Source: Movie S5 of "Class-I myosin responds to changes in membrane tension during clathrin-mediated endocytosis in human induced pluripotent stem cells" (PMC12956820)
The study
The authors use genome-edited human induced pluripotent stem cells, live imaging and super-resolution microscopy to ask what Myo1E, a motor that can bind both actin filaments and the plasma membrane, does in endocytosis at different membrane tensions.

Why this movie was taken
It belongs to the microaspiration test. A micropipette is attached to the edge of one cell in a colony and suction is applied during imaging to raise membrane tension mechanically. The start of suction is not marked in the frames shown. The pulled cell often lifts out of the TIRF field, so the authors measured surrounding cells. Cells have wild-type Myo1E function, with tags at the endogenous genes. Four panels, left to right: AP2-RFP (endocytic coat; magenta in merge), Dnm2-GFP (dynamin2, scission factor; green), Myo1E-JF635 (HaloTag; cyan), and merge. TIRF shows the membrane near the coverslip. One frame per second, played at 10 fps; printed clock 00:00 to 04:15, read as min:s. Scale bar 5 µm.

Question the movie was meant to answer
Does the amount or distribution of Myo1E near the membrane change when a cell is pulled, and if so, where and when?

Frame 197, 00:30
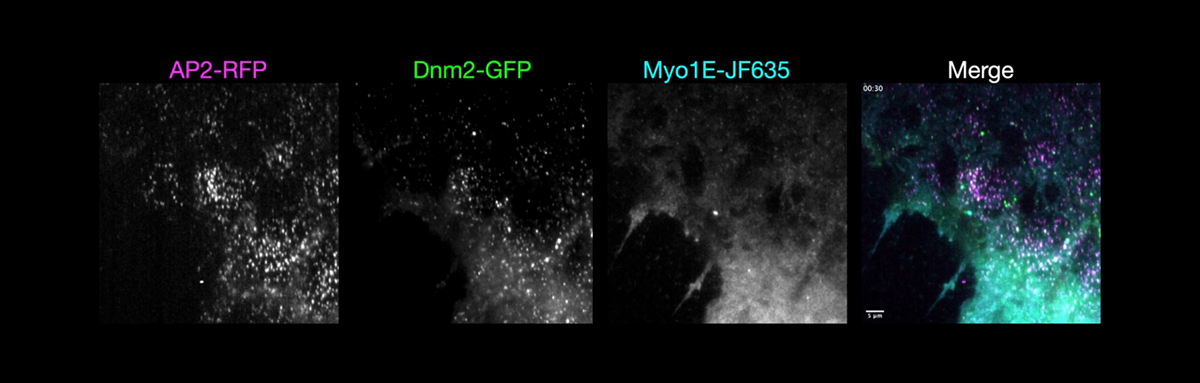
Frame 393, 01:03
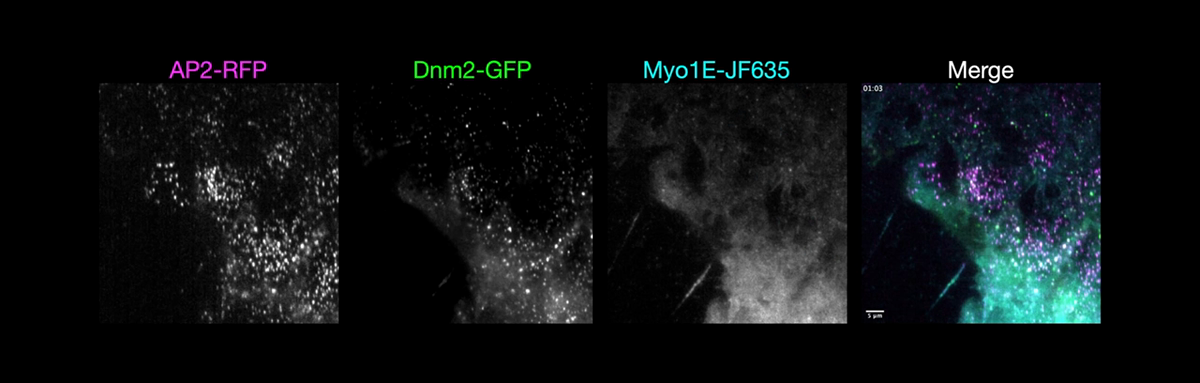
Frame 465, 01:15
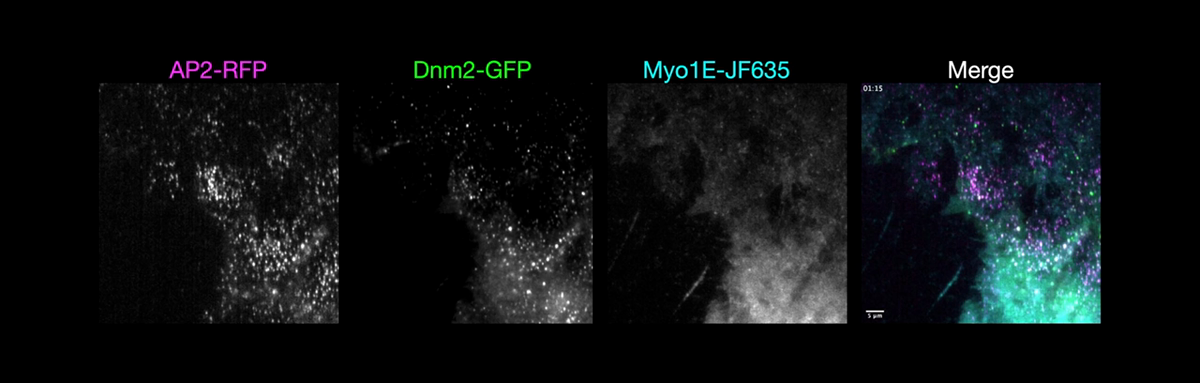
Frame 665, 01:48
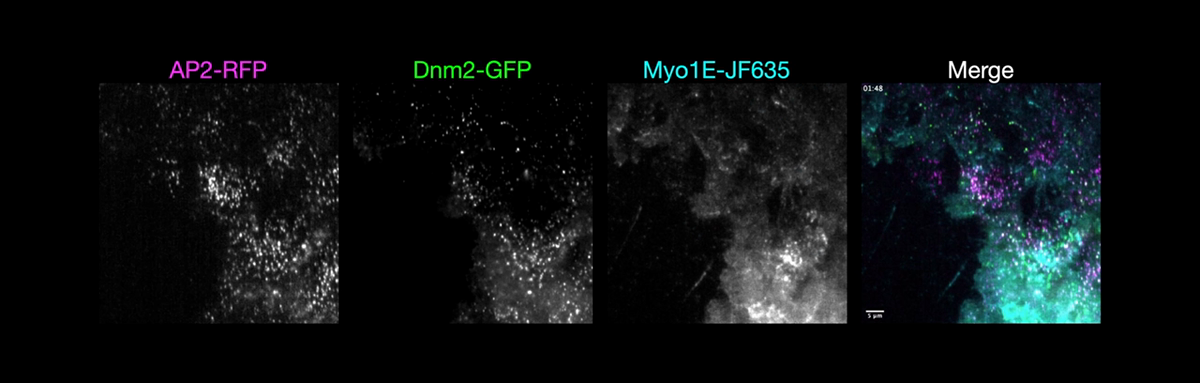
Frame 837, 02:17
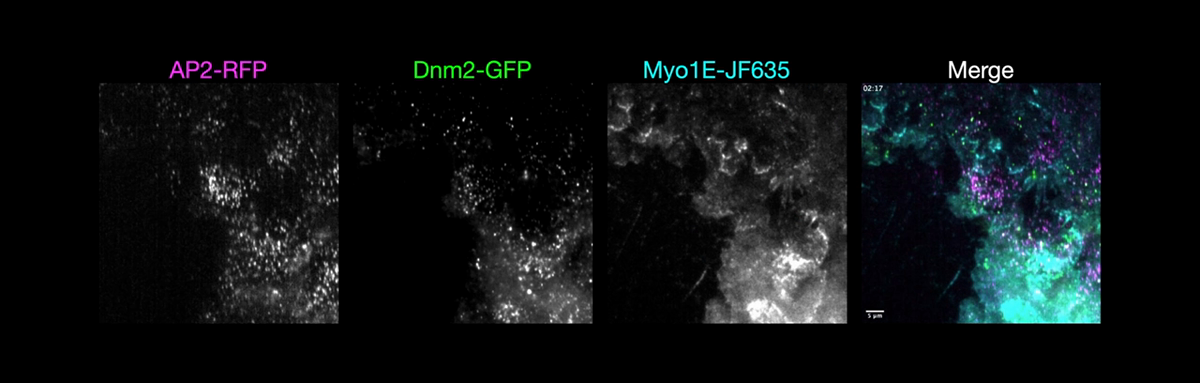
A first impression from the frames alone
Myo1E rises after the taut margin lets go, not while it is taut. Seen: between about 00:57 and 01:05 the free margin is drawn into a smooth, taut line, yet Myo1E forms no new clusters. Fine Myo1E clusters appear in the brightest cell only after the sheet disappears (01:05-01:07), from about 01:16-01:26, and then neighbouring margins become lobed and ruffled. Inference: the trigger could be sudden release, loss of a neighbour or newly freed edge, which promotes protrusion and branched actin, and not only raised tension. Cells still attached to the pulled cell could be at higher tension at the same moment, so the two readings compete. A slow response to the earlier stretch is also possible.

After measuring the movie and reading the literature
Myo1E gathers in neighbours after pulled sheet disappears
In one filmed pull on a stem-cell colony, the motor Myo1E began to gather in cells around the pulled one only after its sheet suddenly vanished from view, but the pull had begun just 16 seconds earlier, so this film cannot say whether the stretch or its release was the trigger.

The deciding tests could not be run: suction times are unmarked, there is no tension reporter, and no movie shows release without suction. What follows concerns one event in one field.

A pipette pulls on the margin of one cell in a stem-cell colony while Myo1E is watched near the glass. The first reader saw Myo1E gather only after the taut margin let go. That order is real. The margin starts to retreat at 51.5 s, turns smooth and taut, and the sheet vanishes at 67 to 69 s in two one-second steps, in Myo1E and Dnm2 together. Of 88 image patches that later gain Myo1E texture, none does so before 67 s. All six fitted non-lobe cluster onsets follow the loss, at 73 to 92 s. Coat and dynamin signals in the neighbours show no step, so focus is not the cause. Mean Myo1E is less clear: in three of six regions its upturn cannot be told apart from the loss.

The inference about release is undecided. The retreat lasts about 16 s before the loss, and the authors' average curve needs about 15 s after suction to recross baseline (read by eye). A plain lag would look the same. In the one other aspirated movie, ArpC3 rises with no abrupt loss in the measured margin window, although it is a different protein and its lag ranges from about 4 to 30 s by region and by choice of start. Brightfield keeps the pulled cell's body at the pipette afterwards, so what let go was probably its hold on the glass. Three of three margin regions respond after 130 s, which speaks against the new edge itself as trigger, though their bright baseline delays detection.

Some results go the other way. This movie reaches half its rise at about 118 s, later than the published average for either zero and closer if the loss is taken as zero. The dip used to place suction is small.

I put a delayed response to the pull at about 0.5 and release at about 0.3. The paper plots the delayed rise and says pulled cells often lift away, but the passages read do not discuss release. Myo1E at protrusions is known, and raised tension can reduce actin assembly in neutrophils. What is left is a caution: in this example, stretch and lift-off lie within one response lag.

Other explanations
Release or loss of hold as trigger (about 0.3). For: 0 of 88 patches before the loss and 6 of 6 non-lobe cluster kinks 4-25 s after it; it is the sharpest mechanical event; the half-time mismatch with Fig. 3D leans this way. Against: S4 (1 of 1) rises without a step; the pulled cell body stays at the pipette; mean Myo1E may turn up before or at the loss. Test needed (release without suction) not available.
New free edge or lost neighbour as main cause (about 0.05). Against: 3 of 3 margin regions are late. May explain the later lobes.
Chemical or calcium wound signal, or another unmeasured cause (about 0.13). Onset has no relation to distance (rho -0.07, p 0.5) and half-time is slightly earlier far away (rho -0.32, p 0.002), which gives no outward wave; no reporter, untested.
Focus, drift or display artefact (about 0.02). Neighbour AP2/Dnm2 show no step; 0.5% of Myo1E pixels are saturated.
Hypotonic S7 does not settle it: Myo1E patches are present from the first frame, mean falls 75 to 40 and relative texture rises 0.17 to 0.29 while isotonic S6 stays 0.21-0.23; part of the S7 ratio rise could be the falling mean, and no pre-shock frames are shown.

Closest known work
Nearest opened: PMC12956820 (source). Same field and an average delayed Myo1E rise; left over here is only the order within one movie (sheet loss at 67-69 s, clusters afterwards) and the caution that stretch and lift-off are not separated.
PMC3863413 (opened, passages): Myo1E gathers at tips of active lamellipodia and actin polymerization sites; no pulling.
PMC4900667 (opened, passages): raised tension lowers actin nucleation through PLD2/mTORC2 in neutrophils, the opposite sign to the source's reading; no Myo1E.
PMC7815704 (opened, passages): junction-associated lamellipodia review; its reference list names PMC3639391, 'Release of cellular tension signals self-restorative ventral lamellipodia to heal barrier micro-wounds' (NOT opened, title only): a likely precedent for release-triggered protrusion.
PMC3167843, PMC10173786 (not opened; abstracts): neighbour removal and sheet retraction; lamellipodia-like protrusions at junctions.

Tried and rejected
Outward wave from the pulled cell: none. Focus or stage jump: rejected. S4 area kink as pull start: too imprecise (CI 8-23 s), so lamella dimming was used, a choice that affects the lag. Aligning S5 to Fig. 3D for suction time: recrossing and half-time give inconsistent answers, so left open. Absolute S6/S7 comparison: not made, display scaling unknown. AP2 texture in the pulled cell rose 13.7 to 19.7 between 45-50 and 65-70 s, just before the loss: unexplained. Literature searches found no Myo1E release result; PMC3639391 surfaced only as a reference and could not be opened with the calls left.

